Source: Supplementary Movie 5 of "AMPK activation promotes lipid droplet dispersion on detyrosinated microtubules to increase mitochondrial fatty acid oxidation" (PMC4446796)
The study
The authors load cultured cells with oleic acid (OA) so that they store fat in lipid droplets, then change the nutrients or add drugs and follow where the droplets are, how they move and how they are used.

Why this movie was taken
To compare droplet behaviour when AMPK is manipulated with drugs. Live Vero cells (monkey kidney line; the paper's default, not restated for this movie) were loaded with OA for 24 h, then treated for a further 16 h before filming. Four labelled panels: top left, glucose plus OA; top right, glucose plus OA with AICAR (AMPK activator, 2.5 mM); bottom left, no glucose and no added OA; bottom right, the same with Compound C (AMPK inhibitor, 10 µM). Red is Nile red (lipid droplets); blue is Hoechst (nucleus). Single confocal sections, about 0.74 s apart, for 1 min; the printed clock runs 00:00 to 60:00, read here as seconds. No scale bar is visible.

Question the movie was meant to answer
Does activating or inhibiting AMPK change how lipid droplets move, and if so how?

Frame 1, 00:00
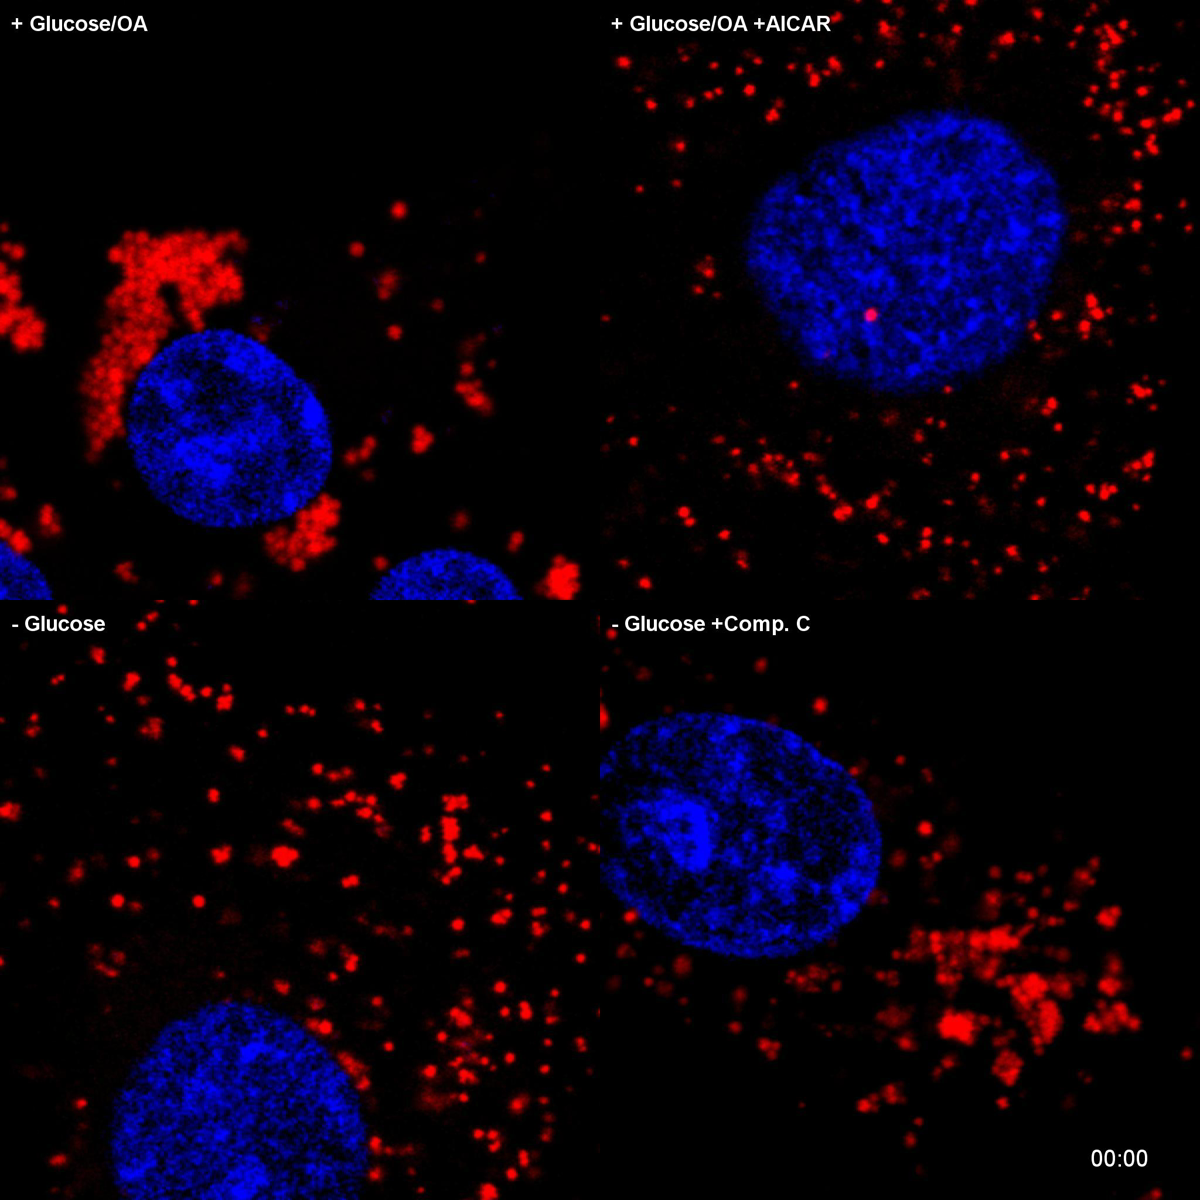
These cells store oleic acid as triglyceride in lipid droplets, oily cores wrapped in a phospholipid monolayer and coat proteins, which Nile red reports here beside Hoechst-stained nuclei. In many cell types, droplets born at the ER travel along microtubules on dynein and kinesin, and in starvation they supply fatty acids to mitochondria through lipases or autophagy. AMPK senses falling energy as rising AMP. AICAR, converted in cells to the AMP mimic ZMP, should switch it on despite plentiful glucose; Compound C should block it during glucose lack, though both drugs have other targets. The experiment asks whether AMPK state sets droplet movement.

After 16 h of treatment, the arrangements already differ. The fed cell holds most of its droplets in dense clusters pressed against the nucleus, with few loose ones. The glucose-starved cell has mostly single droplets or small groups spread through its cytoplasm, and the AICAR-treated cell resembles it despite being fed. With Compound C, the starved cell keeps many droplets in a looser cluster to one side of the nucleus. This pattern fits AMPK promoting dispersion, probably by freeing droplets for transport, but one section of one field per condition cannot establish that, and a still frame says nothing about motion.

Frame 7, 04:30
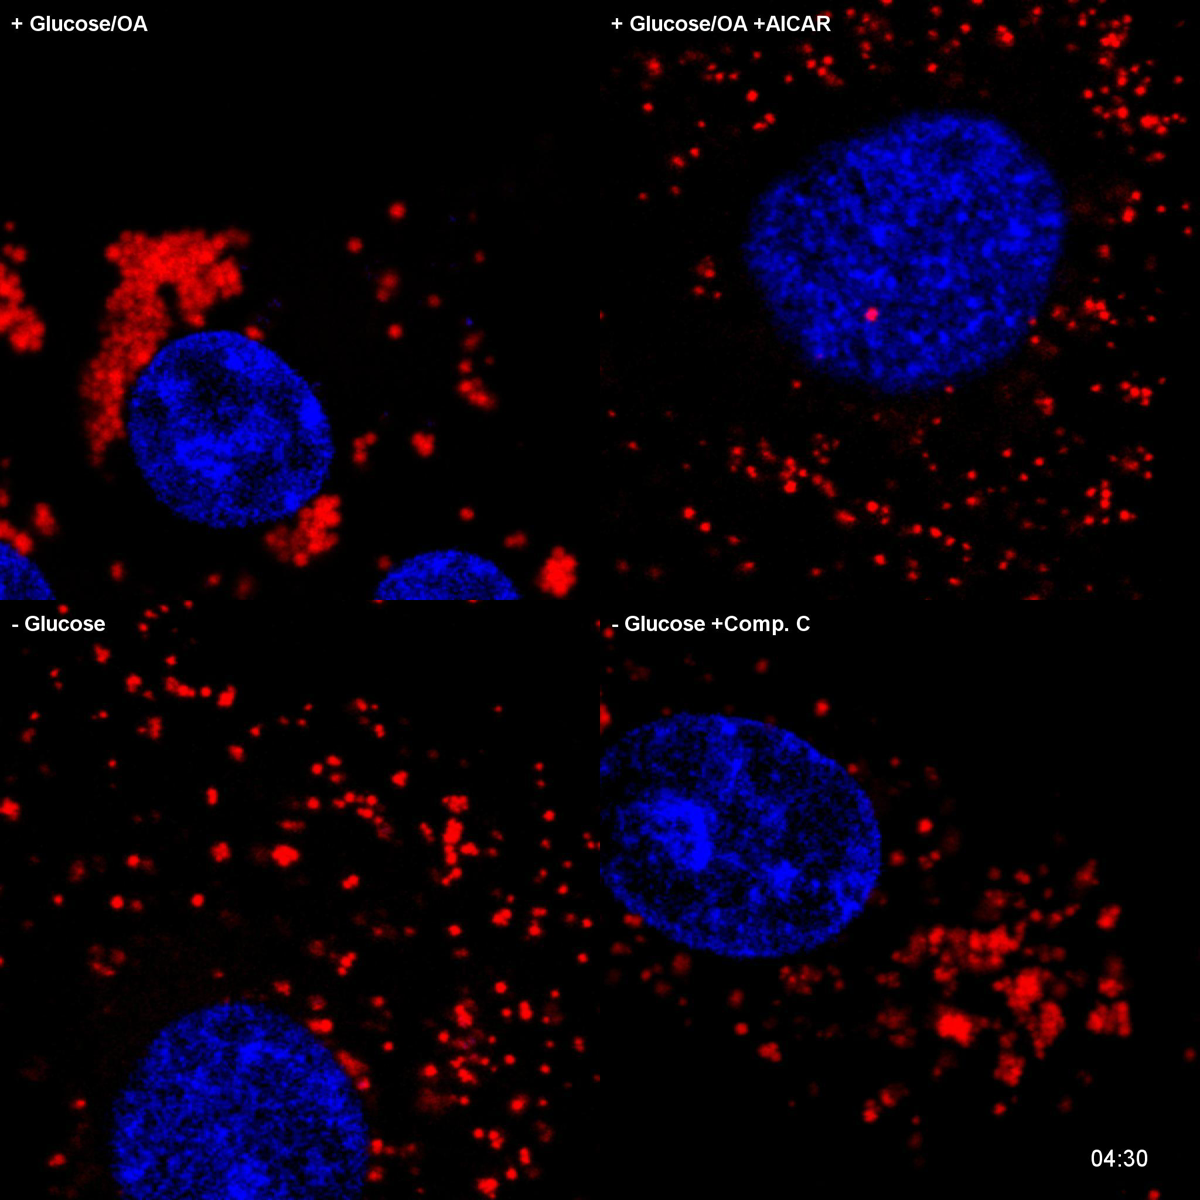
Over these few seconds, the AICAR-treated cell shuffles its droplets more than the other three cells do. Below and to the side of its nucleus, small groups loosen and regroup, and single droplets change neighbours, with no shared direction. Its nucleus and the one droplet overlying it hold still, so stage drift is unlikely. The fed cell's juxtanuclear clusters keep their outlines while a few loose droplets shift slightly, as expected if packing or tethering to neighbours and ER restrains them. The starved cell's droplets mostly jitter near their starting positions, so being dispersed does not by itself mean travelling. With Compound C, the loose cluster rearranges slightly but stays together.

The AICAR motion could be short motor-driven steps on microtubules with frequent reversals, but passive jostling of small, unclustered droplets could look the same, and some may simply cross the optical section. I see no clear sustained run, so a link between AMPK and directed transport remains untested here.

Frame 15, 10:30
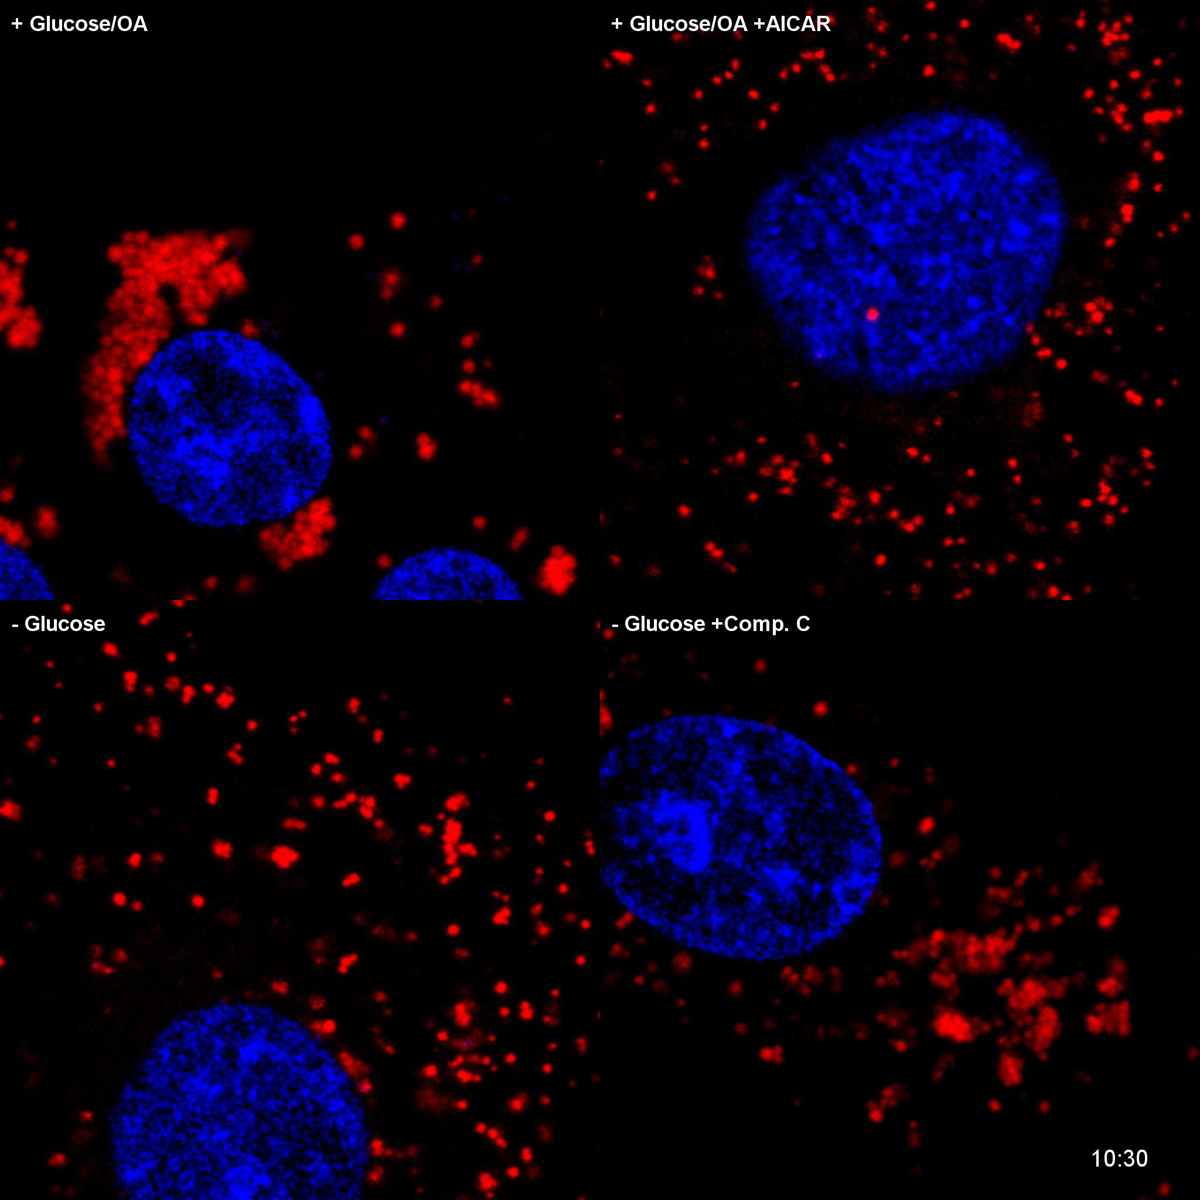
The AICAR-treated cell keeps remixing its droplets, and after six more seconds many of those below and beside its nucleus can no longer be matched to their earlier positions. The population still occupies the same band of cytoplasm, so this is local exchange without net movement toward or away from the nucleus. One passage can be followed among the sparse droplets farther below the nucleus: a droplet moves about four droplet widths in five seconds along a narrow straight line, while a neighbour moves the opposite way, and they meet in a small group. Opposite motors on a shared microtubule could do this, but so could jostling within a thin strip of cytoplasm. The droplet overlying the nucleus and a small group beside it stay put, probably because some droplets are tethered or confined.

The starved cell's droplets are also well separated, yet most remain recognisable near their earlier places. Lack of crowding therefore cannot by itself explain the AICAR motion, though the AICAR droplets are smaller and could be jostled more easily. The fed cell's packed clusters and the Compound C cluster shift only slightly. The weaker motion in starvation also means AMPK activation, which is not measured here, need not act alone.

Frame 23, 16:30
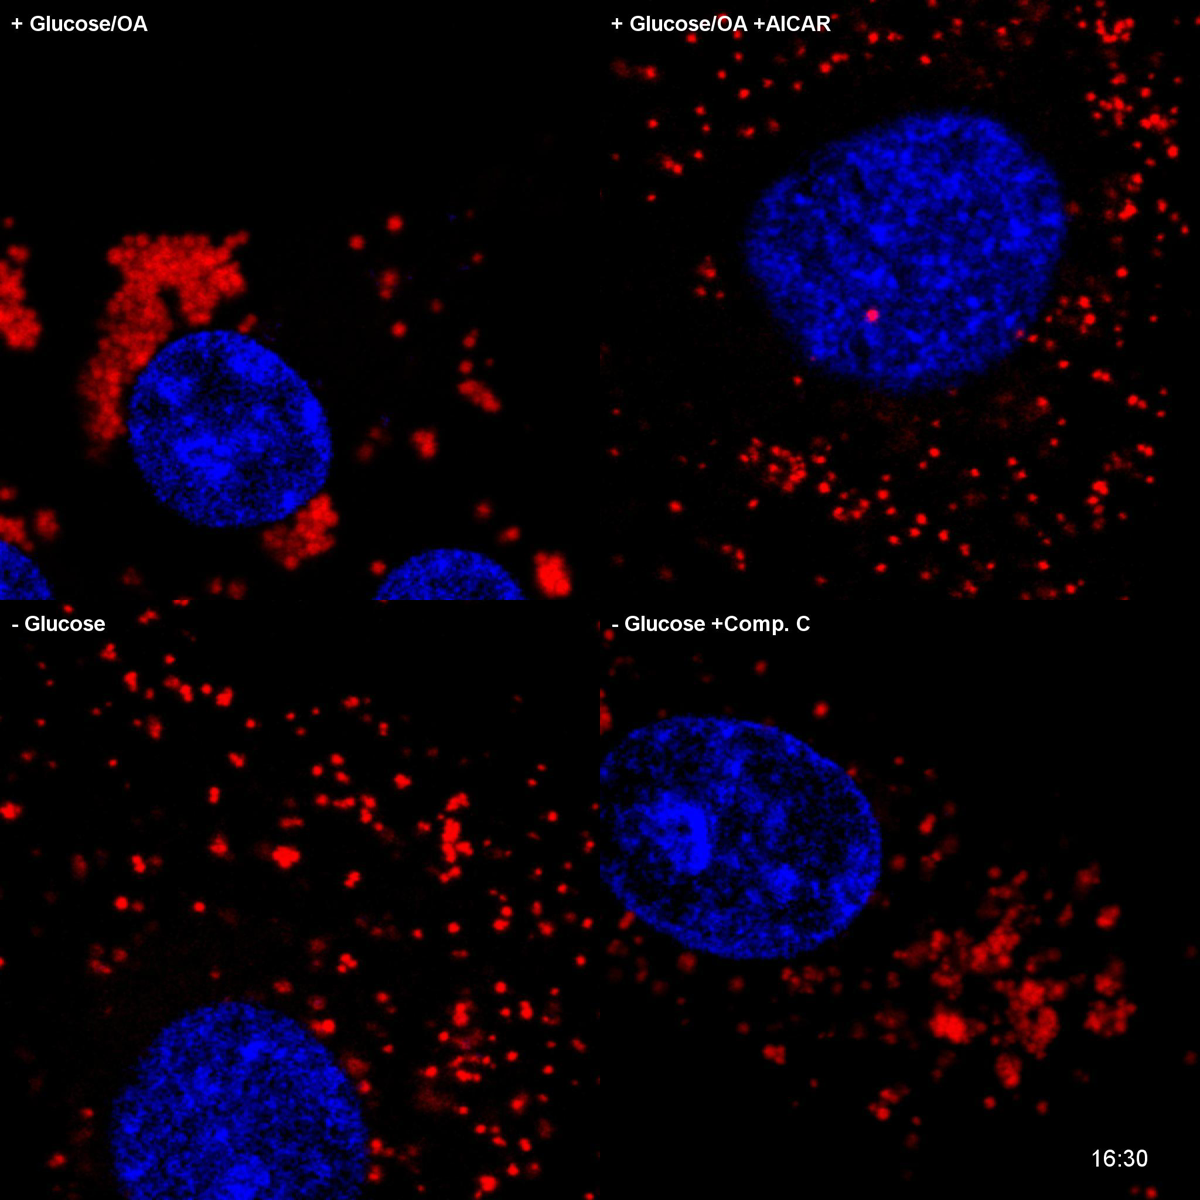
The AICAR-treated cell goes on exchanging droplets locally, and its small groups look short-lived. Below the nucleus, a loose group draws together within about three seconds, loosens briefly and ends as a tighter knot that has gained droplets, while the neighbouring group opens into mostly single droplets. These droplets can therefore still gather, so AICAR has not simply abolished clustering. Opposite changes so close together argue against bulk cytoplasmic flow. Short motor-driven steps with reversals probably contribute, but random motion and droplets entering or leaving the section remain possible, and no new sustained run is clear.

With Compound C, a chain of single droplets strung outward from the upper part of the cluster breaks up, its inner droplets folding in beside the cluster, while the densest clumps stay recognisable. These droplets are therefore restrained rather than frozen. The fed cell's juxtanuclear masses keep their shape, with only small shifts among loose droplets. Most of the starved cell's droplets again hold their places, so withdrawing glucose has not reproduced AICAR's mobility here, even though both cells have dispersed droplets.

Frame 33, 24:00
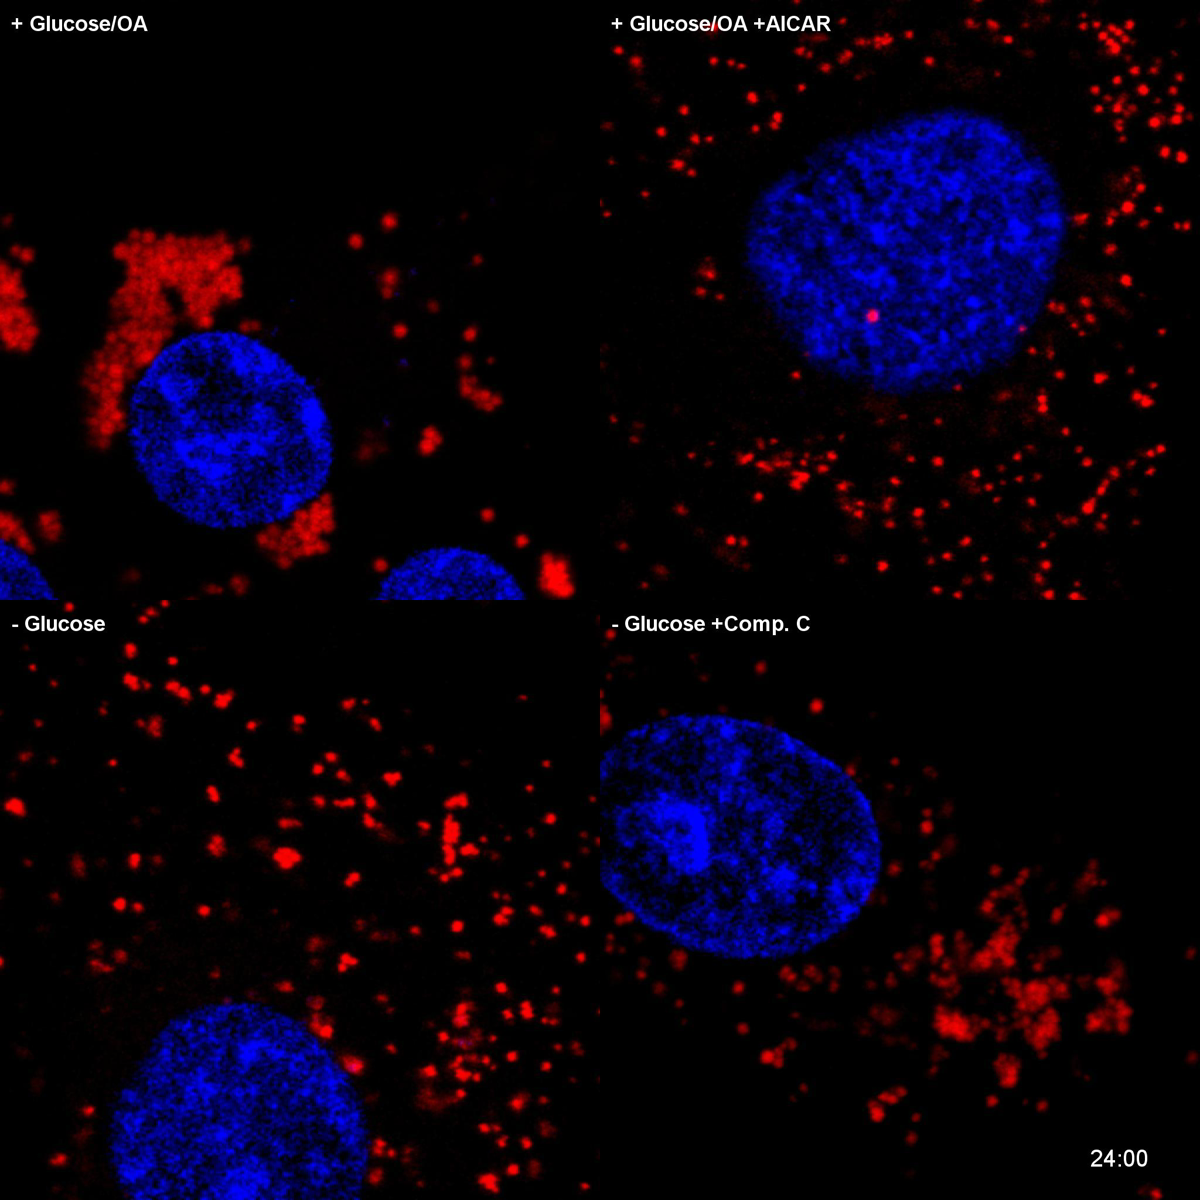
The AICAR-treated cell keeps taking apart and rebuilding its small droplet groups. The tight knot below the nucleus loosens over these seven seconds and is now a flattened string of small droplets, so that gathering was reversible and probably not fusion. Toward the cell's side, several droplets now form a slanting row where they had been more loosely grouped. Such a row could mark droplets sharing a microtubule or another linear support, such as an ER tubule. Microtubules are not labelled, though, and chance alignment is possible in a field this crowded. I still cannot follow one droplet along the row, so it hints at tracks without showing transport.

The starved cell's droplets largely keep their pattern, including the elongated group above and to the side of the nucleus. The fed cell's packed masses also persist, and the Compound C cluster reshapes at its edges without dispersing. The difference in mobility is therefore sustained, but it is clearest for AICAR, not for every condition expected to activate AMPK.

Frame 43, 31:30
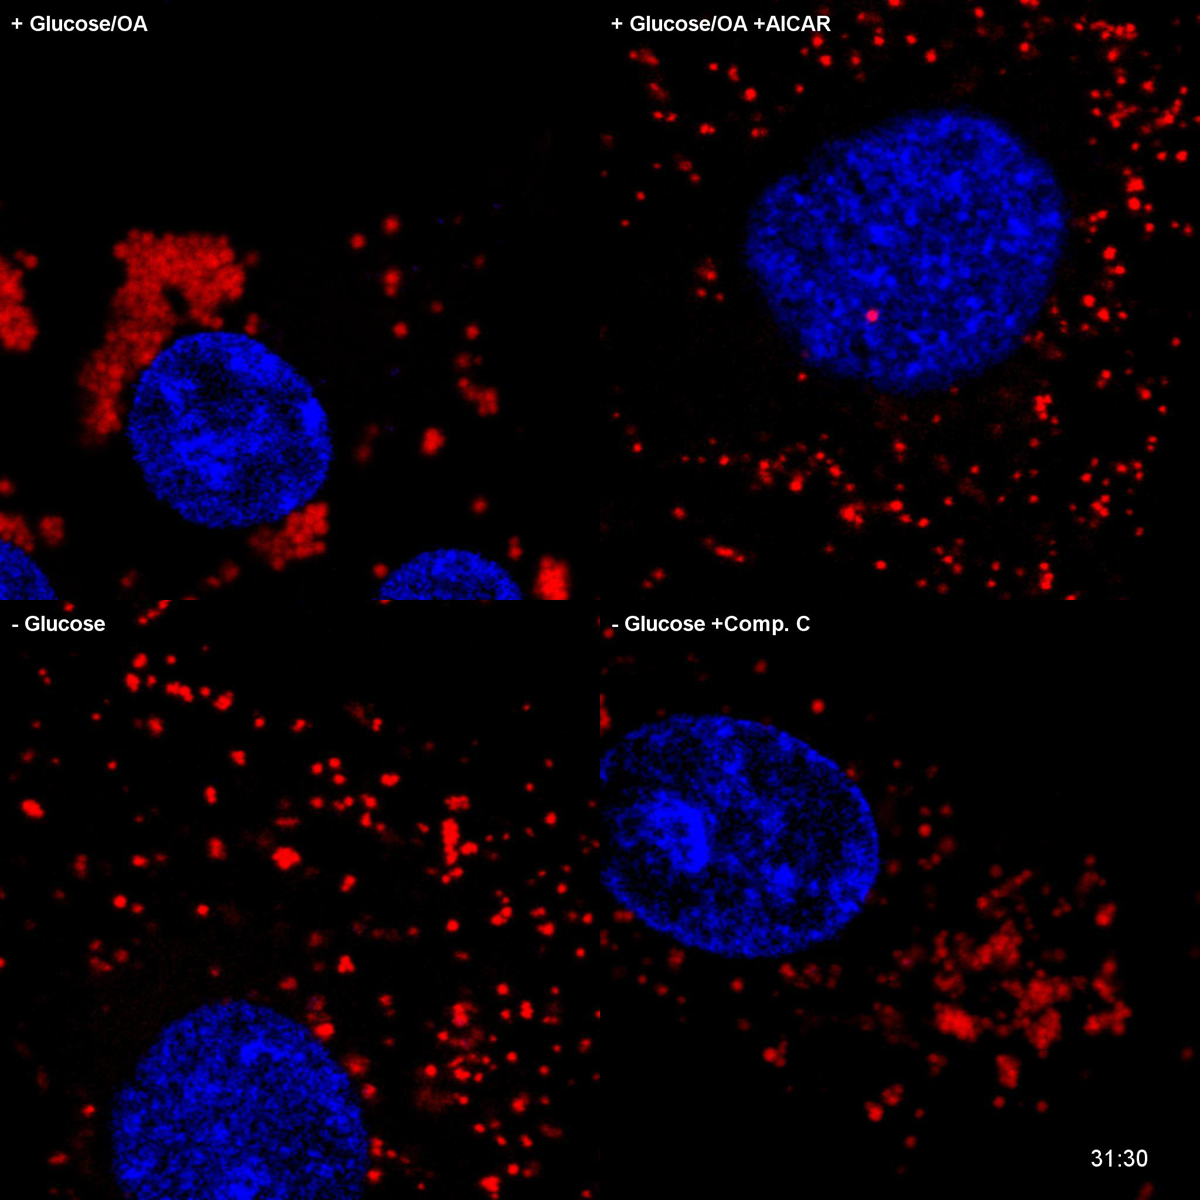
The AICAR-treated cell keeps reshuffling its droplets, and the slanting row at its side breaks up within the first few seconds, leaving scattered droplets. This weakens my suggestion that the row marked a shared track: droplets leaving a microtubule or stepping along it at different speeds could break it up, but so could the end of a chance alignment. Below the nucleus, the string bunches briefly, then spreads into a looser group, again without net movement toward or away from the nucleus. The droplet over the nucleus stays put.

The starved cell mostly keeps its pattern, but one small droplet group near the edge of the field shifts sideways by about its own width while neighbours barely move. This local displacement could be motor-driven, so some starved-cell droplets can relocate even if most stay confined. The fed and Compound C clusters deform slightly without shedding obvious droplets, as expected if droplets within them remain held together.

